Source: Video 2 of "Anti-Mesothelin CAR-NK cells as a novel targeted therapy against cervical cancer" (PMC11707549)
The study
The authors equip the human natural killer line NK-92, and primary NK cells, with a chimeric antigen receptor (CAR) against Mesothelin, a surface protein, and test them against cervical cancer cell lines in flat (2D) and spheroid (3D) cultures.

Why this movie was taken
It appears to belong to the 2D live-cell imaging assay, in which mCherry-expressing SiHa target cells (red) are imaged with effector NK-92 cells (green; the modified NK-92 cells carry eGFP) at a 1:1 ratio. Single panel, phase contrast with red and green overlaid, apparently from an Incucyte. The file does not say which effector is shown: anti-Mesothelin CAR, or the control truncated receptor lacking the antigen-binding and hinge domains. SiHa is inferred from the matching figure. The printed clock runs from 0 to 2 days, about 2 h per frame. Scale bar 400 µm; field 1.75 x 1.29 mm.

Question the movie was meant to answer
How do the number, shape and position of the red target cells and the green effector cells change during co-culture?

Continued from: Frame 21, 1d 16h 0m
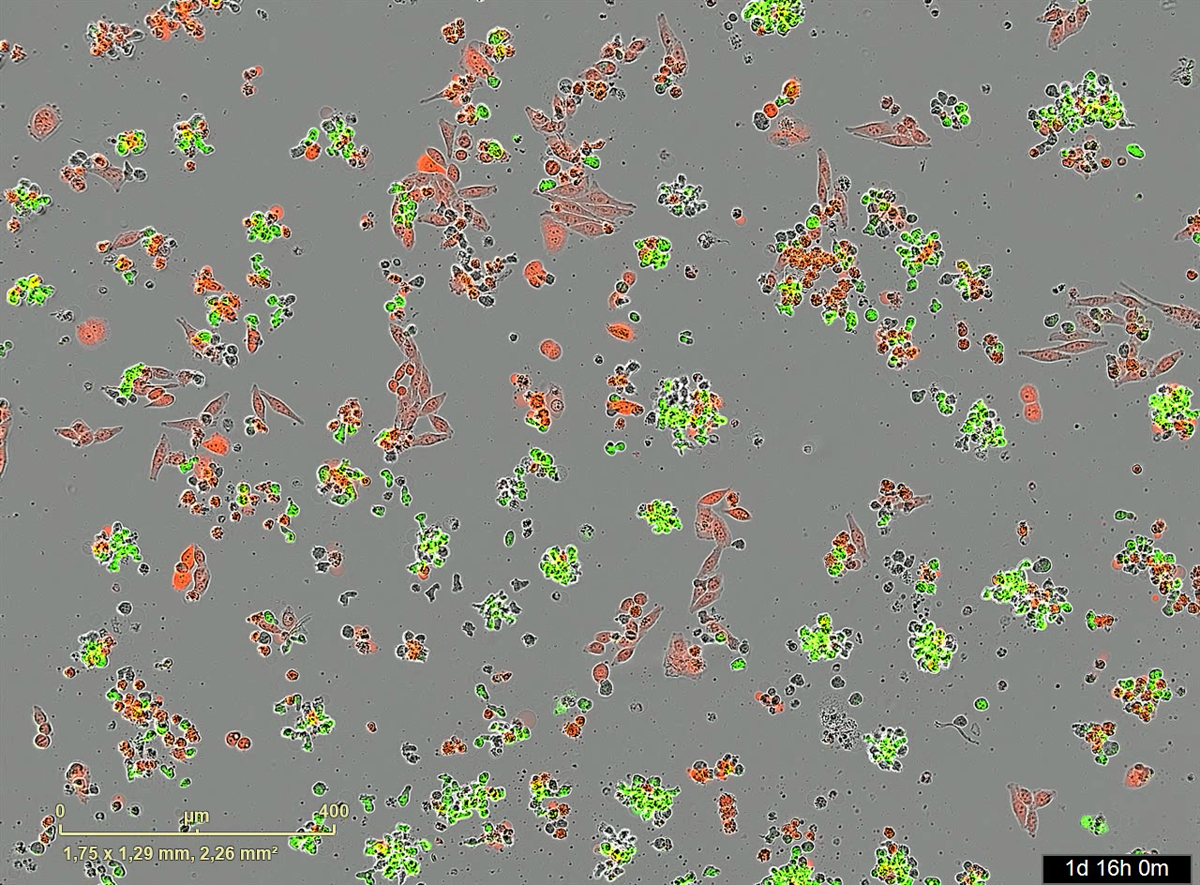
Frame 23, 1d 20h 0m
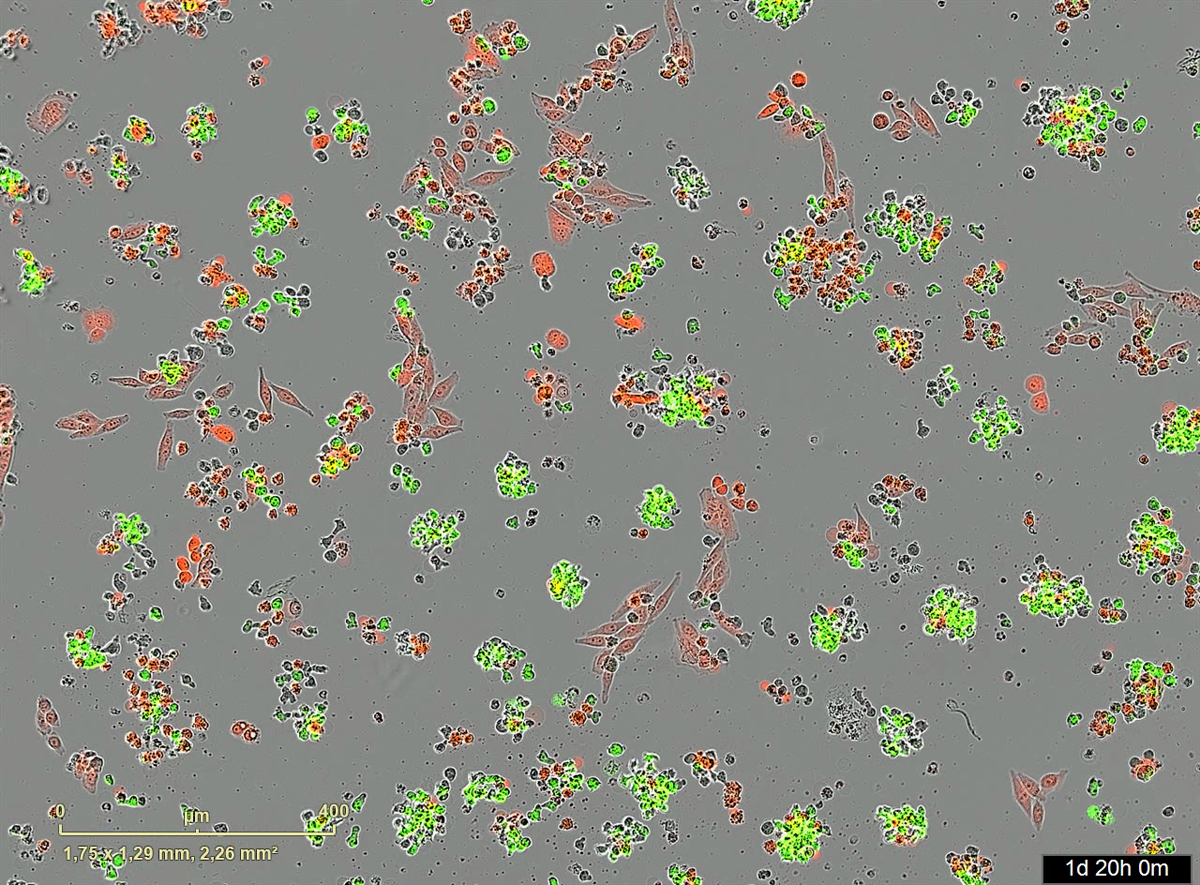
Killing and regrowth now depend strongly on which SiHa cells the NK-92 clumps reach. Left of the triangular colony's remains, the flat group that had persisted is losing its upper part: effectors mix with rounded mCherry-positive bodies, while the lower cells stay spread. As eGFP-positive cells crowd onto a pale, flat target above the remains, its mCherry breaks up into granules although its thin outline lingers. In the remnant of the tight island, right of the lower strand, smooth, pale, mCherry-positive balloons swell from the granular bodies around the effectors by 1d 18h, suggesting membrane damage or late apoptosis, while the last spindle stays attached.

Below centre, rounded cells beside the strand flatten by 1d 18h and form a larger spindle colony by 1d 20h, fitting post-mitotic re-spreading. Small dark cells, perhaps eGFP-dim NK cells, sit on it without visible collapse. At the strand's top, flat cells become several smooth round bodies, either dividing or dying.

Several NK clumps tighten into compact balls, probably through NK-NK adhesion. Effectors held there may leave distant survivors unchallenged, such as the flat colony of four cells in the lower right.

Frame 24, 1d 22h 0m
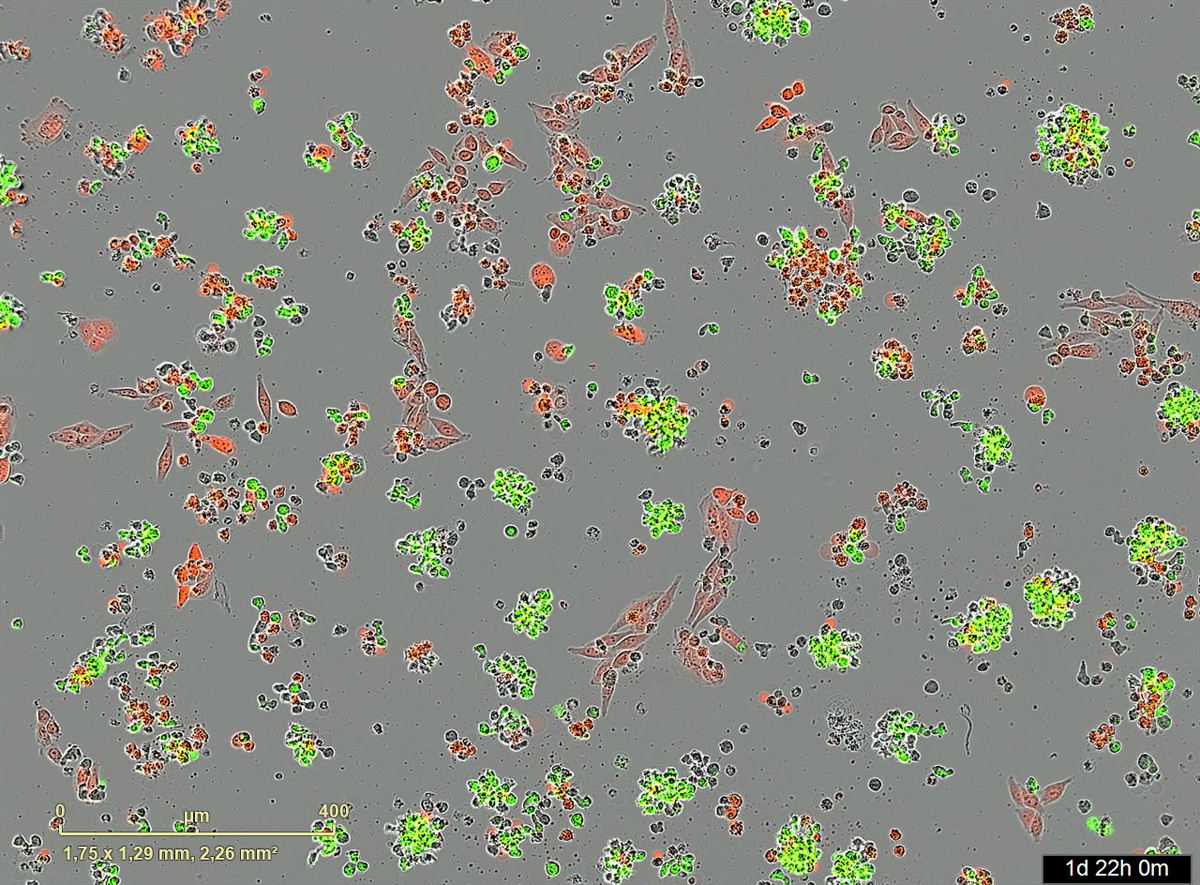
The surviving SiHa cells are still cycling, but NK-92 cells are now reaching more of them. At the top of the strand below centre, two of the smooth round bodies flatten, favouring division for those, while others stay round and granular. At left, strongly mCherry-positive cells that were two flat cells at 1d 16h and four rounded ones at 1d 20h spread into spindles, fitting fresh daughters. A group at upper right also flattens, although an NK clump now touches its edge. An eGFP-positive cell has also reached the isolated lower-right colony, whose cells, now five, remain flat.

Effectors settle on the spindle at the tip of the former triangular colony, which looks shorter or partly hidden. The tight island's last spindle is gone, yet the pale balloons beside it persist with eGFP-positive cells between them, supporting lytic death. The lower patch of the strand below centre also gathers rounded bodies.

Contact still does not guarantee death: small dark cells, some perhaps eGFP-dim NK cells, lie on the strand and spindle colony, which remain spread. These cells may be poorly recognised, the effectors may be exhausted, or killing may simply be delayed.

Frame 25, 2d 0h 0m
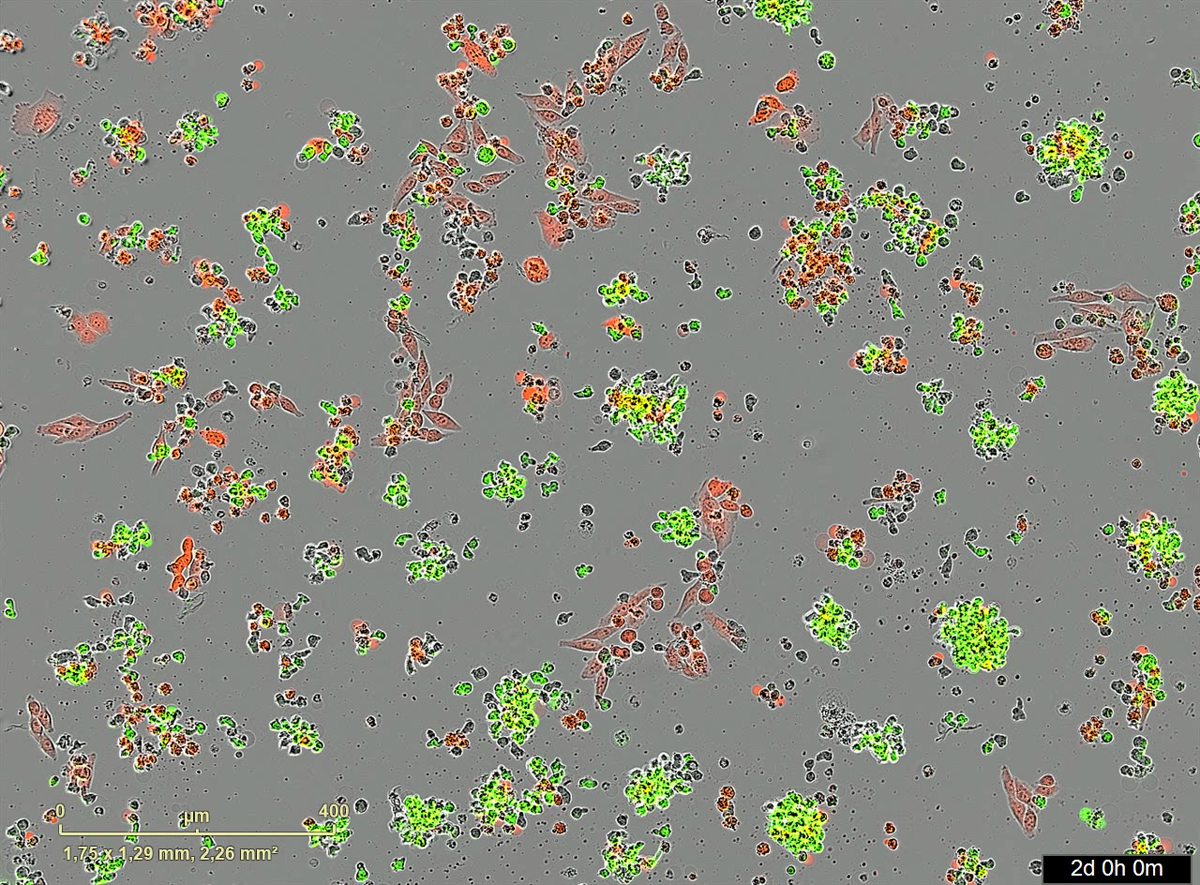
By two days NK-92 cells have destroyed much of the SiHa population but not cleared it. At upper right, the clump that had reached the flat group now sits among its members, and only about two clearly spread cells remain at its far side. Effectors also occupy the tip of the former triangular colony, where the last spindle is gone or hidden. In the lower-right colony the eGFP-positive cell is still in contact, yet most members stay flat; one cell has given way to a small round and a flat one, perhaps by division.

Survivors still turn over. On the long strand left of centre, two rounded cells, at least one with a plate-like bar at 1d 22h, are replaced by smaller spread cells, fitting mitosis. In the colonies below centre, several cells round up among small dark cells and a few eGFP-positive ones; with no later frame, division and early death cannot be separated.

Two large NK clumps at right merge into one compact ball, probably by NK-NK adhesion, which may limit search for distant targets. The study's uncaptioned companion movie with eGFP-negative effectors, probably unmodified NK-92, makes a useful comparison: there mCherry-positive cells cover about five times their starting area by two days, against barely more than the starting area here. Killing therefore goes with the eGFP-marked, modified effectors, but crediting it to Mesothelin binding would need the truncated receptor.

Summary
NK-92 cells kill SiHa cells mainly where they touch them, and SiHa spreading and division oppose that loss. At 0 h both populations are round, with NK cells already in small clumps. SiHa cells flatten from about 4 h, and the first likely contact-linked loss appears between 8 and 12 h. From about 14 h surviving targets divide and form colonies while NK clumps dismantle others. The triangular colony grows until about 1d 6h, then collapses from the contacted side between 1d 8h and 1d 16h. That moving front fits perforin/granzyme delivery at synapses better than a diffusible toxin, although no synapse or death marker is shown. Dying targets mostly become granular, often mCherry-positive bodies among effectors; some balloon, and at least one loses its mCherry within 2 h. Some NK cells die too, swelling and losing eGFP, yet the eGFP-positive area roughly triples and clumps become larger and more compact, probably through proliferation plus adhesion. At 2d much of the SiHa population is destroyed, but dividing or re-spreading survivors remain in several colonies.

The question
Largely answered for shape and position, partly for number. SiHa cells go from round and scattered (0 h) to spread colonies (18 h to 1d 6h), then to rounded, granular bodies with far fewer spread cells (1d 20h, 2d 0h). mCherry covers about 4.7% of the field at 0 h, peaks near 7.7% at 12 to 18 h and falls to 5.3% at 2d. NK-92 cells go from small scattered clumps to large, compact ones, many on former target sites; eGFP area rises from 1.1% (6 h) to 3.5%. Areas are not cell counts: spreading inflates mCherry, clumps hide cells, dead bodies often keep mCherry, and some effectors are eGFP-dim. In the uncaptioned companion movie of apparently the same targets with eGFP-negative effectors, probably unmodified NK-92, mCherry area instead rises from 4.7% to 25%. This supports killing by the modified, eGFP-marked effectors. In a second pair, with different-looking targets, mCherry fades almost identically with either effector and many cells stay spread, so the benefit probably depends on the target. Without captions or an identified truncated-receptor control, Mesothelin binding by the CAR is likely but not proven.

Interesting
1. Some SiHa cells stay spread despite touching effectors, notably in the strand left of centre and the colonies below centre. A strongly mCherry-positive target near the centre, held by an eGFP-dim NK cell from 0 h, became two cells, and one still remained at 1d 22h. Such cells may have low Mesothelin or strong inhibitory ligands, or meet exhausted or eGFP-dim (possibly CAR-low) NK cells. The persistence is fairly certain, the cause is not. Test: recover survivors, stain for Mesothelin and HLA-E, and re-challenge them with fresh sorted eGFP-high cells.

2. NK clumps merge into compact balls, two at right by 2d. Clumps may concentrate attack on colonies yet slow the search for distant targets. Merging is clear; the cost is a guess. Test: track single NK cells, disperse clumps or block LFA-1 (noting that this also impairs synapses), and use a proliferation dye to separate growth from aggregation.

3. Some targets balloon into pale, mCherry-positive discs (12 h, 1d 10h, 1d 18h onward) while others shrink to granules. The 12 h balloon loses its mCherry by 14 h, leaving a ghost, whereas the late balloons keep theirs for hours. This suggests two death modes, perhaps gasdermin-mediated lysis (caspases and granzymes can activate gasdermin E; PMC10659411) versus apoptosis, or lysis following apoptosis. Moderate confidence in the shapes, low in the mechanism. Test: image caspase-3 reporter and membrane dye, with gasdermin E knockout.

